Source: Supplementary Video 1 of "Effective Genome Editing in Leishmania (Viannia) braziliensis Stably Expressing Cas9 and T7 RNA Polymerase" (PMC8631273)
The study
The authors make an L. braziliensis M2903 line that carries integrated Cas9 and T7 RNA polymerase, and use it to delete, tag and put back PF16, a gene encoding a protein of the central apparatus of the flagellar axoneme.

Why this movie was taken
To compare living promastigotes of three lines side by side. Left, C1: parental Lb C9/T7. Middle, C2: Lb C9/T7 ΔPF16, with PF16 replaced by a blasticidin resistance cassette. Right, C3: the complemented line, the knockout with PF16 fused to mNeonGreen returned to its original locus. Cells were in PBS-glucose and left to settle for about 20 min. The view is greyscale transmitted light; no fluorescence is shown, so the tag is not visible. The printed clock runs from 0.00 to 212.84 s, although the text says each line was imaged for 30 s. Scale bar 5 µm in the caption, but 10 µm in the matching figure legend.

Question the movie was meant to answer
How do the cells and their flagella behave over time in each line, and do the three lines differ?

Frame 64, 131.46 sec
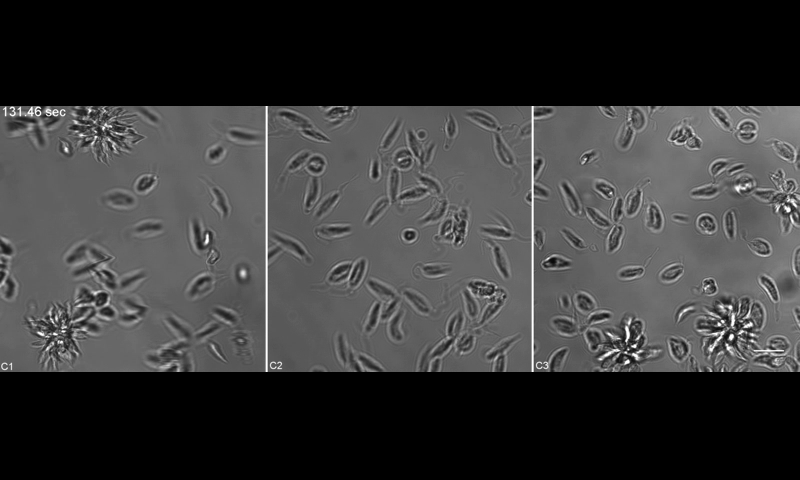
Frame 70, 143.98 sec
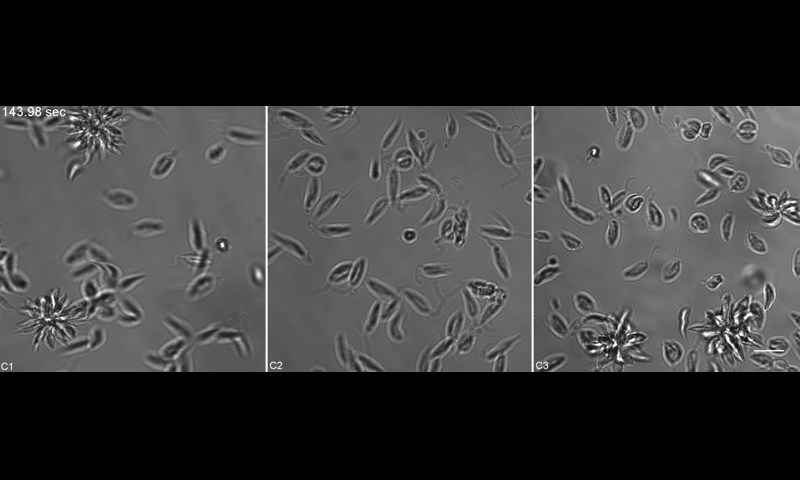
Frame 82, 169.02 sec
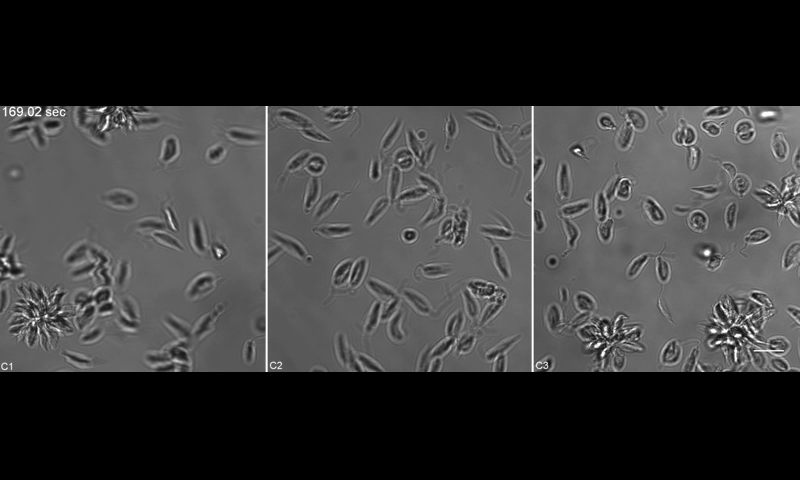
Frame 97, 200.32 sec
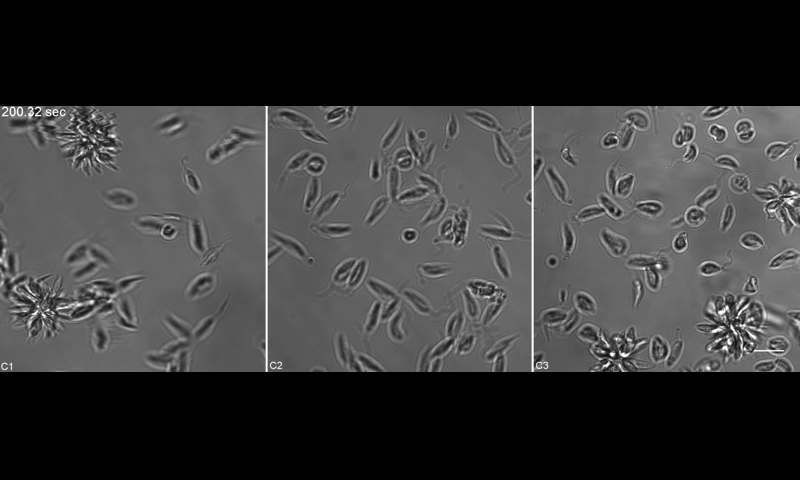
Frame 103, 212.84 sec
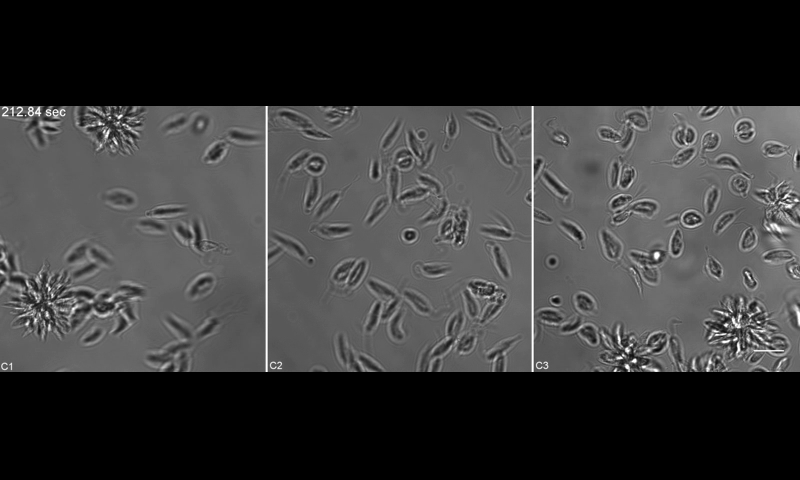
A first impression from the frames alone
One knockout flagellum goes in and out of a kinked, probably trembling state while its body stays still. Seen: this flagellum is hooked, S-shaped or swept sideways at different times, looks zigzag in several later images and then smoothly curved again. The edge flagellum folds and unfolds, but its changes look smoother. Bodies barely move. Inference: residual dynein activity may be intermittent and differ between cells, so loss of PF16 could leave uncoordinated bursts instead of uniform paralysis. Passive flexing could explain slow shape changes, but less easily kinks confined to one flagellum.

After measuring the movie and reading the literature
Knockout flagellum zigzags may be slow-scan distortions
A parasite flagellum lacking PF16 still flicks within fractions of a second although the cell cannot swim, and the sharp zigzags seen for one flagellum in this movie are probably, though not provably, that motion distorted by a slowly scanning microscope.

PF16 helps stabilise the central pair of the flagellar axoneme; Leishmania without it stop swimming. The first reader saw one knockout flagellum pass between zigzag and smooth shapes and proposed intermittent dynein bursts confined to it.

The shapes are there. The 105 frames are 35 images, each repeated three times. The middle flagellum is clearly zigzag in 5 of 35 (f64, 70, 79, 88, 91), within a ten-image window, and smooth again in f94-100. Such clustering has chance probability 0.010, but I scored by eye after the fact, and half the window is not clearly zigzag. Bodies stay still to about 0.17 pixel. Bending is not confined to this flagellum: the edge one is multi-bent in 3 of 35 images, and two more change shape. Trembling cannot be seen at one image per 6.26 s.

Are the zigzags true shapes? Methods say that illustrative videos came from a laser-scanning microscope; Video 1's slow clock fits that. A scanner draws a swinging filament as a zigzag. Two settled parental cells show horizontal combs at the flagellar end, and passing cells look torn. The f79 path is 50.5 pixels, against 25-33 in eight smooth images.

Several tests did not help. The other three measured zigzags are about 32-33 pixels, near the smooth range. Re-scanning the camera clip gave no more jaggedness than noise alone, so I withdraw that test. Near-horizontal line content is as high in camera images as in the zigzags. Sharpness and spectra were uninformative. Single camera frames also show sharply folded knockout shapes. I therefore favour scan distortion at about 70%, with true kinks at about 25%.

Either way the motion is real. In the one knockout cell of Video 2 the flagellum loses shape memory within about 0.15 s, while background does not. Dynein drive is inferred; no energy-depleted control exists.

The paper plots residual tip velocity in Figure 7A while calling the cells paralysed. The biology is in print: L. mexicana ΔPF16 flagella show 'occasional low-frequency actuation of parts of the flagellum', 14% are curled, and central pair defects vary between axonemes. What is left is whether one flagellum switches state for tens of seconds. High-speed camera imaging of many knockout flagella, with and without energy depletion, would decide.

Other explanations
1. True instantaneous sharp kinks (about 25%). For: sharply folded shapes occur in single camera frames of the 1 knockout cell in Video 2; 3 of 4 measured zigzags have lengths close to the smooth ones; the orientation and simulation tests do not favour scanning. Against: f79 length; scanned acquisition; parental combs.
2. Passive flexing by flow or Brownian motion (about 10%). Against: bodies still to 0.17 px while a camera-imaged knockout flagellum folds within about 0.15 s, though that is another cell. No energy-depleted control.
3. Stage vibration or registration fault (<2%). Against: 0.2-0.4 px row shifts in zigzag frames.
4. Focus change: makes the smooth images thick and dark; does not by itself make zigzag paths, but may hide them.
5. A real quiet-to-active switch lasting tens of seconds (about 20%; compatible with the main explanation or with rival 1). For: zigzags cluster in f64-91 (P 0.010, post hoc). Against: only 5 of 10 images in that window, f73 smooth; 1 flagellum; about 35 scan rows per image; focus and orientation change too.
6. Cell-to-cell difference in activity: the edge flagellum has another orientation and is further out of focus, so the comparison is not fair.

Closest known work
Nearest: PMC12233823 (opened by passages): L. mexicana ΔPF16 listed among cells with curled, paralysed flagella 'showing only occasional low-frequency actuation of parts of the flagellum'. Same: residual, partial, occasional activity. Differs: species; no shape traces or episode timing in the passages read. Left as new: only the possible tens-of-seconds episodes and sharp kinks in 1 L. braziliensis flagellum, neither established.
PMC6615630 (opened by passages): ΔPF16 paralysed, 14% curled flagella, disrupted dynein regulation suggested.
PMC5451818 (opened by passages): L. mexicana ΔPF16 immotile; 9+1 and 9+0 axonemes, and central pair angles from -90 to +90 degrees in remaining 9+2 axonemes.
PMC5733176 (opened by passages): L. donovani PF16 null immotile.
PMC12637542 (opened by passages): parental L. mexicana beats at 25 ± 3 Hz; some cells show slow aperiodic motion.
PMC2048497 (opened by passages): Hydin RNAi in T. brucei, central pair misplaced, motility lost.
One search found no paper on scan-distorted flagella.

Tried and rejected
Re-scan simulation: withdrawn, failed its noise control at all three row times (re-scan above noise in 7, 3 and 2 of 20). Horizontal-line share: zigzag above smooth, but camera images reach the same values, so not specific. Automatic tracing locked onto body edges. y/x sharpness ratio: uninformative; C1 moving 1.18 against static 1.31, C2 0.90 against 0.96. Row spectra: combs and zigzags both peaked at 5.3 rows in one comb box, but the other comb box and a background box peaked at 10.7, so no beat frequency is claimed. Video 2 dot spectra: hand-tracked and aliased for the parent. My first report said that five of six images f64-79 were zigzag; that was wrong, the count is 5 of 10 in f64-91 (3 of 6 in f64-79).

